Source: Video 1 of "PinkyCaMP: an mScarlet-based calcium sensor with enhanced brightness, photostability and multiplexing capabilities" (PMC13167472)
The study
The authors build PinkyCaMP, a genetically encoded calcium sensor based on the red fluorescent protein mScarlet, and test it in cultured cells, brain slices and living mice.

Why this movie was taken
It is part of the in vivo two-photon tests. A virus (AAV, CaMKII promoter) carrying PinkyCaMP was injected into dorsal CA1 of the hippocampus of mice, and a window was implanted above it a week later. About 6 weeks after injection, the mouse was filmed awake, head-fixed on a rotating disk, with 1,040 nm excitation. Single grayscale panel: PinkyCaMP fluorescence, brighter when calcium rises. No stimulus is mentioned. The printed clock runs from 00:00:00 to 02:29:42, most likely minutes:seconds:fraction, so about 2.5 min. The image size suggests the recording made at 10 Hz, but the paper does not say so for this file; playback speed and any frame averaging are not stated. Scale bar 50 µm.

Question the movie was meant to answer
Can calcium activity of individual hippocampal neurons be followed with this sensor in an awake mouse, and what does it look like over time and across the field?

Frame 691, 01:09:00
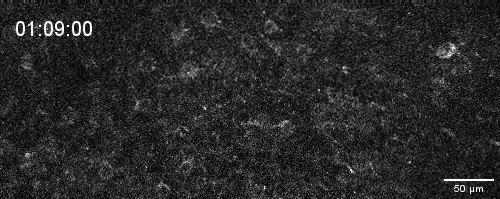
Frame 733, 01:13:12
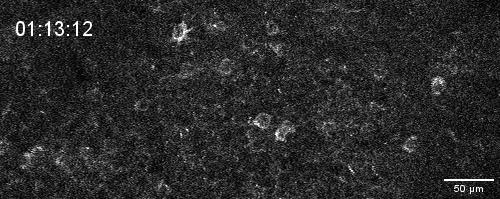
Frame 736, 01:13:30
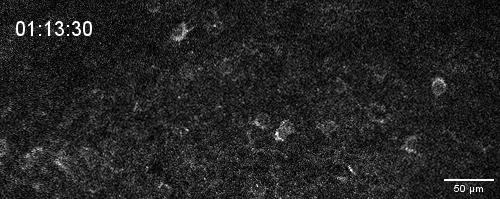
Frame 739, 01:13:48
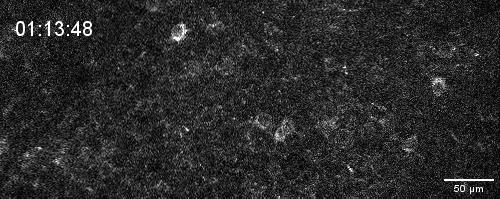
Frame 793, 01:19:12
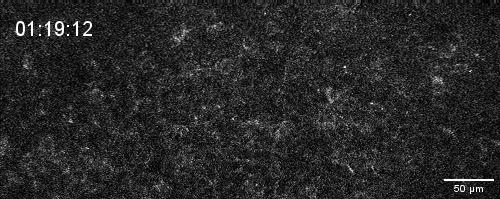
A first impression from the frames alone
The process of the central cell can be bright while its soma is weak, and the reverse. Seen: at 69.0 s, 76.8 s and 81.3 s the thin process or its base is clearly bright while the somatic ring is faint or incomplete. At 72.6 s both are bright, and at 73.8 s the soma is a clear ring with little process signal. The ratio of process to soma therefore changes over seconds, which goes beyond the earlier reading of one compartment that simply loads more strongly. Established: spikes spread back into dendrites, and pyramidal dendrites can also generate local calcium events with little somatic spiking. Inference: some events may be local dendritic events, or back-propagation that varies in strength. The process may instead belong to, or overlap with, another cell such as a member of the neighbouring pair, and a tilt of the plane during jitter could favour one compartment. The process has a small volume, so noise is high.

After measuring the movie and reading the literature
Neighbouring cell overlaps a branch, mimicking dendrite-only signals
A thin branch of one hippocampal neuron seems to light up independently of its cell body, but in all eight episodes measured its own cell body or an overlapping neighbour was active too, so separate branch activity is not shown.

The decisive test, whether the focal plane moved, cannot be run: the movie has no structural channel or z-stack. What can be counted is whether the process ever lights up alone. In 0 of 8 episodes does the distal process rise without its own soma or an overlapping neighbour being raised, one of the eight being weak. In 6 of 6 soma events the base, proximal and distal process average above quiet level.

The first reader's appearance is real. Averaged images show a process with weak soma at frames 688-697, 742-757 and 763-769, and a clean ring without process at 733-739 and 796-799. But the bright base follows the soma (r=0.93), with a ratio of 2.7-3.5 at five times cited. Being the brightest part, it stays visible when the ring sinks into noise.

The distal stretch varies beyond photon noise (residual sd 9.2 versus 5.1). It lies on the rim of a second soma, N, which lights it at 205-215 and 1295-1305. Beyond soma and empirical noise, N removes 66% of the variance, the main field-wide pattern 6%, and 28% stays unexplained. N does not explain frames 691, 733-739 or 769.

Focus change is a plausible second cause, but weaker than it first looked. The leading fast pattern elsewhere in the field predicts the process residual and another cell's neurite residual (cross-validated r 0.29 and 0.43; null limits 0.08 and 0.10). With the soma active, its two extremes give equal base brightness but process 51 versus 34. Against it, the left and right halves of the field agree poorly (r=0.17), only the left predicts the process, and the pattern correlates -0.35 with mean brightness. Base residuals are not predicted.

Some measurements favour the dendritic reading. Residuals near 3 sd remain at 757 and 814, and sustained positive base residuals persist at 757-766, 772-781 and 802-808. Against variable back-propagation, the process drops from 84 to 15 in one kept frame, fast for a sensor with 5.6 s half-decay in culture; the soma also shows fast steps.

The figures of the in vivo two-photon work show whole-cell traces only. The nearest paper, PMC7318612, already describes axial motion affecting small structures more than somata; others find independent dendritic events rare. For this one cell, independent dendritic activity is not supported. Overlap is shown; focus change is inferred; a modest local component is not excluded.

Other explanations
Local dendritic event or boosting in A (about 8%). For: residuals after A+N+PC1 stay at z 3.1 (757) and 3.3 (814); sustained positive base residuals at 757-766, 772-781, 802-808 and 268-274 survive PC1, and base residuals persist frame to frame (autocorrelation 0.24), which suits slow calcium better than jitter. Against: 0 of 8 process episodes lack a raised soma; the distal stretch has no sustained positive run after A+N+PC1 (one, 787-793, with PC1-4), and proximal-stretch runs vanish with PC1 though 757-763 returns with PC1-4.

Variable back-propagation (about 5%). For: process missing at 733-739 and 796-799 with soma bright; N does not explain this. Against: process was lit at 718-730 within the same transient; it drops within single kept frames (84 to 15 at 721-724, 18 to -7 to 31 at 793-799), fast for a sensor with 5.6 s half-decay; PC1 is -1.7 to -1.3 and -3.0 to -1.0 there. But soma A also shows fast steps (32, 11, 22 at 733-739), so these are not specific to the process.

Process owned by another cell: true of part of the distal signal; not the proximal part, which A alone explains by 66% and which is lit by A alone at 316-331.

Pure photon noise: rejected for the whole (9.2 vs 5.1), but it can carry single frames. Display clipping: only at the largest peak.

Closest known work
Nearest: PMC7318612 (opened, passages): axial shifts of several microns in awake head-fixed two-photon imaging change the brightness of small structures while ~10 µm somata change little. Same as the suspected focus effect; differs in cortical synapses and a vessel reference channel that this movie lacks. Nothing is left as new.
PMC6821494 (opened, passages): motor cortex; most dendritic transients coincide with global events, independent ones rare, amplitudes can be locally modulated. Differs: sparse cells, motion-corrected.
PMC6974354 (opened, passages): layer 5; high, asymmetric somato-dendritic coupling, about 3% branch-specific events. Tuft and trunk.
PMC13475495 (opened, passages): CA3; states CA1 perisomatic dendrites mostly coincide with soma, local events relatively rare.
PMC6664352 (opened, passages): review, proximal and basal dendrites correlate with soma.
PMC12121936 (not opened, search result only): movement artefacts in subcellular imaging.

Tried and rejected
In-plane jitter: <0.6 px. Lower pair as source of the left process: R2 0.586 to 0.592, nothing. Mean puncta brightness as plane proxy: r 0.15 only. N-free farther part (x231-237): too faint, R2 0.05, so the cleanest test of the distal process cannot be run. Neurites of two other cells (E, F): residuals did not co-vary with A's (|r| about 0.1 or less), which does not support one common focus effect, although structural PCs predicted each (CV 0.15, 0.28); their somas explain only 14% and 25%. Split-field PC1: failed (0.17 left-right; right vs process 0.05). PC1 vs base: none. Cross-channel test: above null in MOESM8 (0.23 vs 0.10) and in one channel of one MOESM7 cell (0.26 vs 0.10), at null in its other channel (0.18 vs 0.19), zero in a second cell. Not runnable: z-stack, single-cell fill, structural channel.

